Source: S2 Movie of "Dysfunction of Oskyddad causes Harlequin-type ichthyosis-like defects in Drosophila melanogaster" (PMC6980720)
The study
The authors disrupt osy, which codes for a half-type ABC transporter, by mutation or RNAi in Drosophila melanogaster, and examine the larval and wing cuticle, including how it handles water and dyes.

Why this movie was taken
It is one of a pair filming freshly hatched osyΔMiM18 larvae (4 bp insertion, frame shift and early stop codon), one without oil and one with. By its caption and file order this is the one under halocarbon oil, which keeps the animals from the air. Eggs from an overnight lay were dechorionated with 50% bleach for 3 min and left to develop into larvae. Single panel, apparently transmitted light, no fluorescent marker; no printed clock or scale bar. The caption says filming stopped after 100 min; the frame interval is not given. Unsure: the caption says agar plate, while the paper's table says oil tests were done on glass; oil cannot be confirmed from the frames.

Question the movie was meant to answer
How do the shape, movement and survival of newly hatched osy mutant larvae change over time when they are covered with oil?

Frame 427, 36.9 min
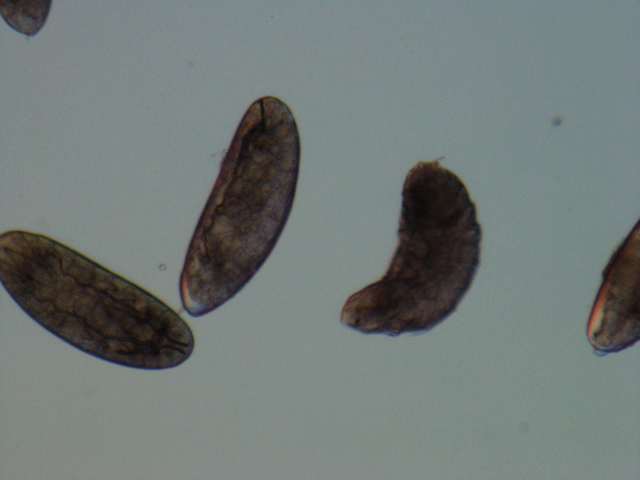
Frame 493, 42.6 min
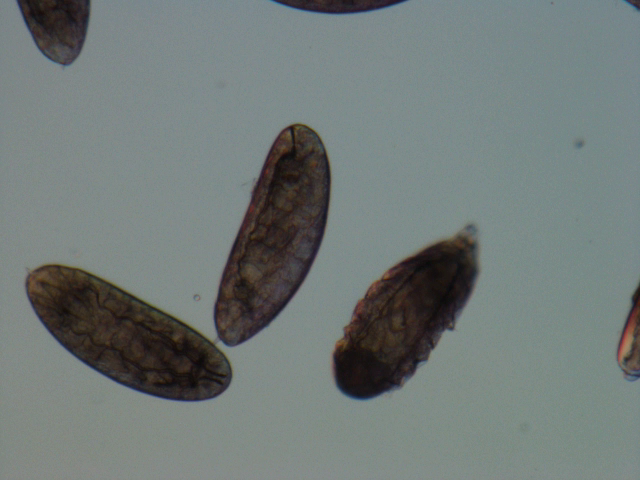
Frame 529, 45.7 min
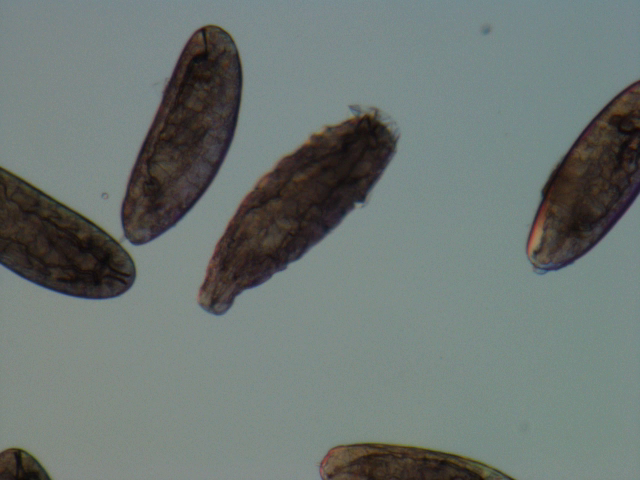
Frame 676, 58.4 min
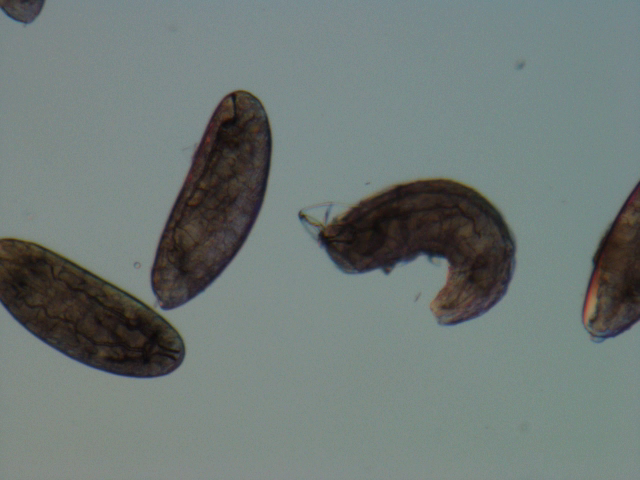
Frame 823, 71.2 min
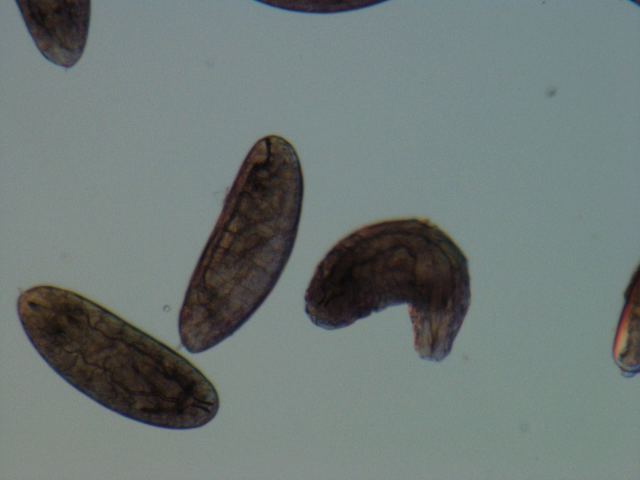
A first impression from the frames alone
The larva repeatedly backs into a film sleeve that it has already partly left. The tail alternates between trailing an empty, creased, transparent film (25.7-26.3, 58.4-60.0, 68.6-69.1 min) and being smooth, round and filled to the edge, with the paired tracheal ends ending bluntly inside (28.6, 34.3, 62.9 min). In the filled state the rear looks much like the pole of an unhatched egg, and film can show at the head end instead. This fits a torn vitelline membrane open at both ends that the hatched animal slides in and out of for more than an hour. The background describes freshly hatched larvae but not such incomplete hatching. A sticky mutant surface, poor traction in oil or bleach-stiffened membrane could each cause it.

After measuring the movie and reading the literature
Half-hatched mutant larva slides back into its eggshell
One fly larva described as freshly hatched appears still to wear the thin inner eggshell, and over about an hour its rear end came out of the closed end of that shell and fitted back into it at least eight times.

The missing tests come first: the film carries no membrane label, no wild-type larva in oil was filmed, and this is one larva. What follows describes that animal; the cause is untested.

The larva is presented as freshly hatched, but it appears still to wear its vitelline membrane. From about 9 min clear creased film trails from the tail, and at other times the tail is round and filled to the edge. In the clearest cycle, frames 305 to 363, film lies behind the spiracles, then the rear becomes smooth and blunt with tracheal ends inside and loose flaps at the head, then film reappears behind the tail.

If the tail refits the shell, its outline should become that of an egg's rear pole. I measured this in 564 frames against an unhatched neighbour. In windows I had called filled, 84 of 127 frames match the posterior pole within 6 px at all five distances; in windows called film, 7 of 301 do. Eight of eleven refills after frame 300 have at least half their frames matching, the last at 927-931. Three do not: 497-519, 807-823, and 563-571, which is much wider than an egg and may be a contracted body. The windows were picked by eye, some are only two to six frames long, and the head end matches by chance in 40 of 564 frames. From frame 941 to the end none of 103 frames match; the film stays beside the body. The rear cap looks closed, so one opening at the front suffices and 'open at both ends' is probably wrong.

The other movie, without oil, also shows a partly hatched larva, with film at the head and the head moving out and in until movement fades by about frame 360. Its rear does not shuttle through empty film. So incomplete hatching is seen in 2 of 2 filmed osy larvae, re-entry of the rear in 1 of 2.

The passages I read do not mention this. The S3 figure, stored under the S2 file name, shows a mutant with an egg-like outline and a torn wisp beside a free control; this is suggestive only. Other figures show osy larvae free of membrane, and S7 does not help.

Poor grip in oil with a loose membrane is the simplest cause. Mutant cuticle carries unspecific material, but the body slides freely, which argues against sticking. The trynity barrier mutant hatches in normal time. Wild type and osy siblings should be timed from head emergence to full exit, with and without oil. The paper's survival counts are separate and are not overturned.

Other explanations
1) Shed cuticle or detached cuticular layer: against, egg-pole profile; first instars do not moult this early (established knowledge); 0.06. 2) Oil meniscus: against, creased film travels with the tail for 90 min; 0.02. 3) Rounding by body contraction with film out of focus: explains the too-wide frames 563-571 and possibly 807-823, so some eye-called refills may be this; it does not explain the return to egg width in 8 windows; 0.05 for all cycles. 4) osy-dependent sticking to the membrane (cause): Fig 3M shows unspecific material on mutant cuticle, but free sliding speaks against adhesion; 0.1. 5) Oil as sole cause of incomplete hatching: S1, without oil, is also half in its shell, which speaks against oil being needed for that, though S1 starts at an unknown stage of hatching and the animal soon stops moving.

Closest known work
Nearest opened: PMC6303098 (trynity), another cuticle-barrier mutant; it times head emergence from the vitelline membrane to hatching and finds it normal. Same stage and membrane; no oil survival test and no re-entry in the passages read. PMC6980720 (source, opened): same animals, survival and flattening only. PMC10697589 (drop-dead eggshell; abstract only): maternal membrane defect with early arrest, different. What is left as new: in one osy larva in oil, prolonged incomplete hatching with repeated refilling of the posterior cap. Ten searches found no report, but they match only titles and abstracts, and larvae dragging membranes in oil may be familiar at the bench (inference).

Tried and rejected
Whole-body film ring did not separate states; tail-local score did only before frame 640. Tail width alone is noisy when head and tail are confused. My earlier count of nine to eleven refills is narrowed to 8 of 11 after the shape test. 'Open at both ends' rejected on outline. Repeated frames and S1 being a copy of S2 rejected.

